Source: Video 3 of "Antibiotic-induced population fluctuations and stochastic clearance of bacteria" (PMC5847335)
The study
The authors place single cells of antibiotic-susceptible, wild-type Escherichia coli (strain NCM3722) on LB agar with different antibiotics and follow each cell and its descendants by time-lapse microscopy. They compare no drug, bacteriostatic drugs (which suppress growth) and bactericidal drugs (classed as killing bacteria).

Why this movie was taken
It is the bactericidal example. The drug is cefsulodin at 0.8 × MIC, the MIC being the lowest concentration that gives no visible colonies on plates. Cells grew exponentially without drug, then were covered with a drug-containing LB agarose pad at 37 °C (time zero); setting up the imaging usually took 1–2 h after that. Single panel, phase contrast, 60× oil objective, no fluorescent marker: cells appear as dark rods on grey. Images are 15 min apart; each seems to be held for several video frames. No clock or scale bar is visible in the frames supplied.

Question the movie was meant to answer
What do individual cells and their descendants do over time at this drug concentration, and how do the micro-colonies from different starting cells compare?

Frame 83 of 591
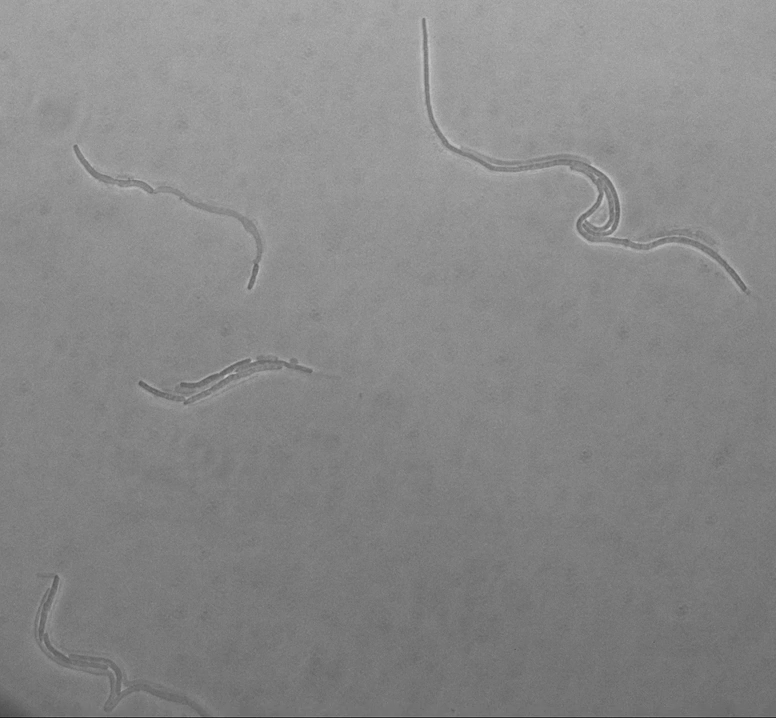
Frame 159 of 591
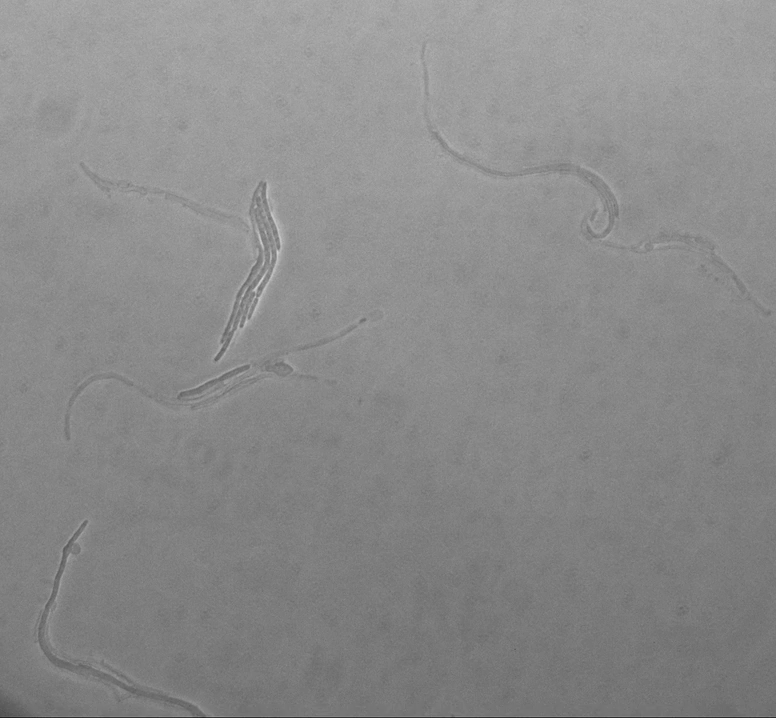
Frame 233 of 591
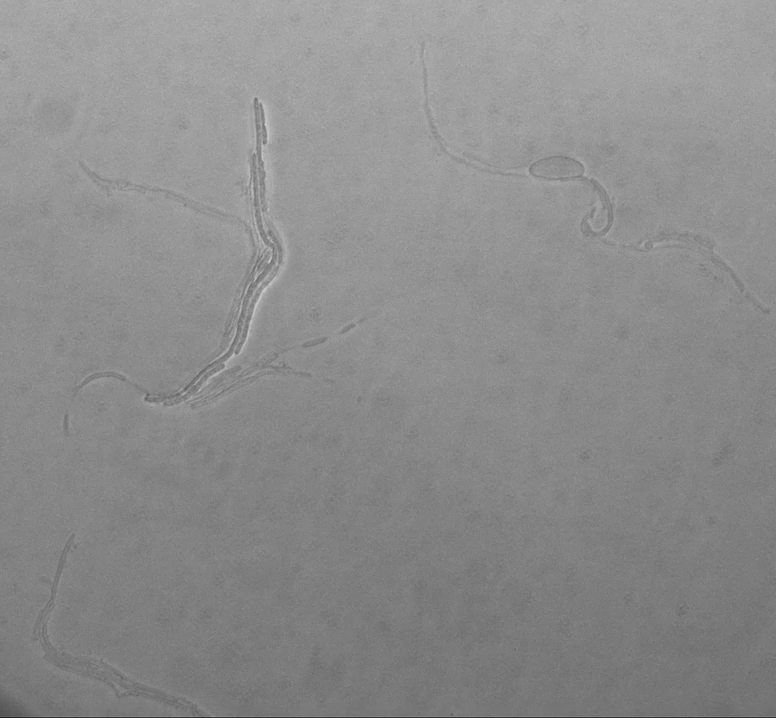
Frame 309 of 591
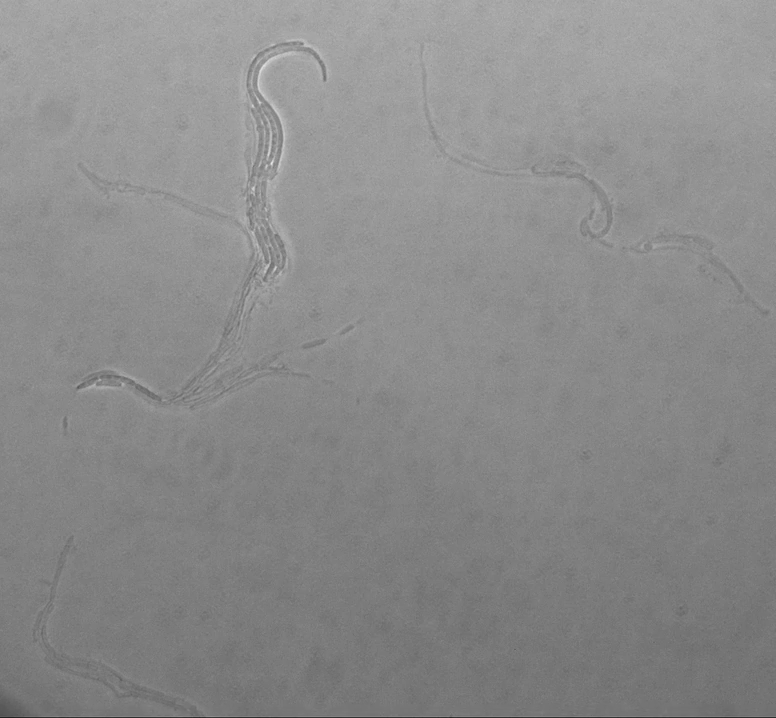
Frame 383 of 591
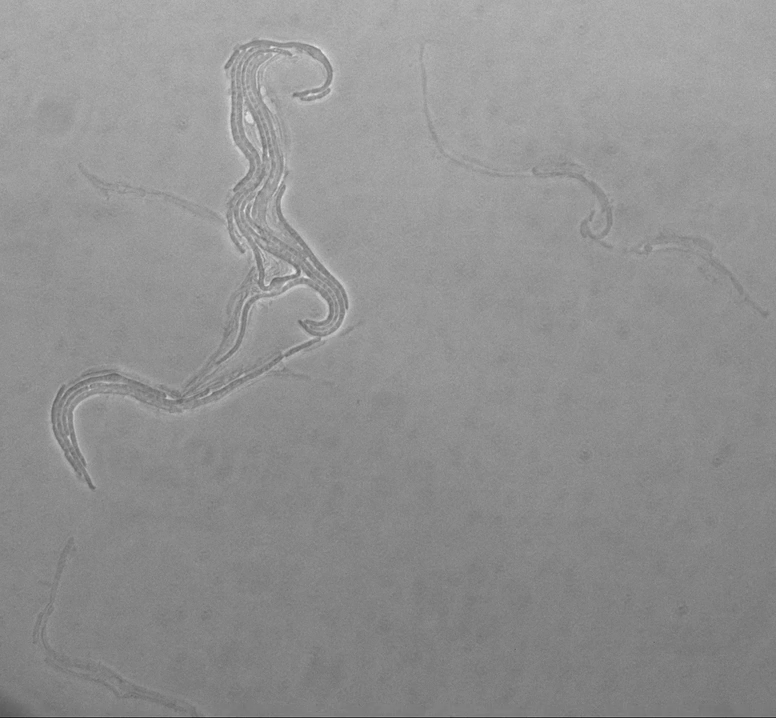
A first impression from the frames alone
Lysis waves recur at roughly similar intervals, like a cycle of regrowth, filamentation and collapse. Seen: heavy losses centre near frames 68-83, 188, 270, 338 and 428. At about 2 min per frame, they are roughly 2.3-4 h apart, and the last four roughly 2.3-3 h. Before several waves the cells are long filaments, and afterwards some survivors are short rods that elongate again. Inference: a purely random birth-death process with independent deaths should not give repeated near-synchronous waves. Each short survivor may restart a delay, several generations of growth in which wall damage, loss of septation or dilution of a protective factor builds up until lysis. Relatives would then die together because they share the time since their last common survivor. The notes report clustering but not this possible timing. Five events in one lineage cannot establish a period.

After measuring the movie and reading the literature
Lysis bursts recur, but no proven cycle
In one bacterial family growing under a wall-damaging antibiotic, cells burst in clusters between spells of regrowth, but the timing was no more clustered or regular than chance deaths can give; the clearest non-random feature is a delay of over two hours before the first bursts, shared by all five families in view.

The decisive check came out against the proposed cycle. In the one family that could be followed, later lysis was no more clustered or regular than independent deaths give; no restart timer or lineage tree was tested.

Five single cells grow under a sub-MIC dose of cefsulodin. No lysis is visible for two hours of imaging; then all five colonies begin losing cells within about an hour (frames 68-98). The upper-left family is reduced to one short rod, regrows, and loses cells again around frames 173-203, 240-270, 330-338 and 383-390. Pale ghosts show that these are real deaths. But a stricter threshold keeps only three peaks, frame 428 is not a peak, the gaps are not free of measured loss, and the last two waves are partial, because the lower-left branch keeps growing.

The first reader argued that independent deaths should not produce repeated waves. They can. Simulated families starting from one rod and required to survive often give three peaks with similar regularity. The observed dispersion of losses is matched or exceeded in 64-99% of runs, and autocorrelation in 6-45%. A strong imposed cycle was recovered in at least 95%, although a weak or branch-specific one might be missed. The null death rate was raised above the published one to match this lineage.

Two features depart from memoryless death. The initial delay appears in 5 of 5 colonies: the published rate predicts 11-15 deaths, and none was seen. Unrelated founders share it, so exposure and growth suffice to explain the timing; the cause was not tested. The second is a hint only. After the single-rod bottleneck, about eight intervals pass without visible lysis, which about 1% of simulations do. It is one event, picked afterwards and scored by eye, and automated losses in that window had to be attributed to an older fading filament.

The source paper already plots such rises and falls as random fluctuation (Fig 2C), shows a second swell with 6-APA, and plots a flat start before colony loss (Fig 3B). Lysis that becomes likelier as filaments lengthen is published for other beta-lactams (PMC10333910), and filamentation delays lysis under cephalexin (PMC7082316). The two control movies show no lysis in sampled frames.

To settle the hint, trace trees in many cefsulodin colonies and ask whether time since the last short ancestor predicts lysis once length is held equal.

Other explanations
1. Chance losses at constant hazard (the paper's model). For: matches spacing, dispersion and autocorrelation of the later waves. Against: fails the first 2 h in 5 of 5 colonies; about 1% for the post-bottleneck quiet; the published rate 0.54/h almost never produces this lineage (1 of 3565 runs), so a higher rate was needed. About 60% adequate for later waves, below 5% for the first.
2. A timer restarted by each short survivor (first reader). For: one quiet spell after one bottleneck. Against: no excess clustering, branches out of step, partial last waves, peak count depends on threshold. About 15% for some restart of the delay, below 10% for a period. Not simulated directly.
3. Length-dependent lysis without memory. For: long filaments are prominent among the dying and short rods among survivors, impression not counted. Against: my simple version fits no better than constant hazard, with about 1% for the quiet spell too. About 40% as part of the cause.
4. Shared shocks (temperature, focus, drug). Against: the neighbour's loss at f128-135 falls while this lineage grows, and later losses spare the lower-left branch. About 5%.
5. Packing or sliding artefact. Affects wave size and count (5 peaks or 3); ghosts confirm that deaths occurred. About 10% for any given wave.

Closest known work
PMC5847335 (source, opened): same data; plots colony fluctuation, collapse and regrowth as random. Left over: it does not test wave timing or remark on the initial delay in the passages read.
PMC10333910 (opened in passages), the nearest outside paper: beta-lactam lysis probability rises sigmoidally with filament length, with a damage-accumulation model. Same: delayed, length-linked lysis. Differs: other drugs and doses; no repeated waves in surviving lineages in the passages read.
PMC7082316 (opened in passages): filamentation delays lysis under cephalexin; mutants lacking PBP1b lyse early. Differs: regrowth is after drug removal.
Abstract only: PMC8372035 (lysis mechanics), PMC3490869 (cefsulodin and PBP1b), PMC7431077 (stochastic establishment).
Six searches returned no paper on periodic lysis in a lineage at constant dose; they cover titles and abstracts only.
What remains new is at most one untested hint that the delay restarts after a bottleneck.

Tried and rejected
A small black-tophat undercounted packed colonies and was replaced. One script returned no output and was rerun in smaller form. T=0.15 loses two of five peaks. The published death rate 0.54/h gave 1 accepted run in 3565, so 0.75-0.95/h was used, conditioned on survival: the null is fitted, not independent, and one null (0.75/h) has only 74-116 runs. The length-dependent model at lower rates gave too few runs (0 of 2626; 13 of 3020). No manual lineage tree: 15-min sampling and packing make identities unsafe. Cell number at image 8 is an estimate by eye.

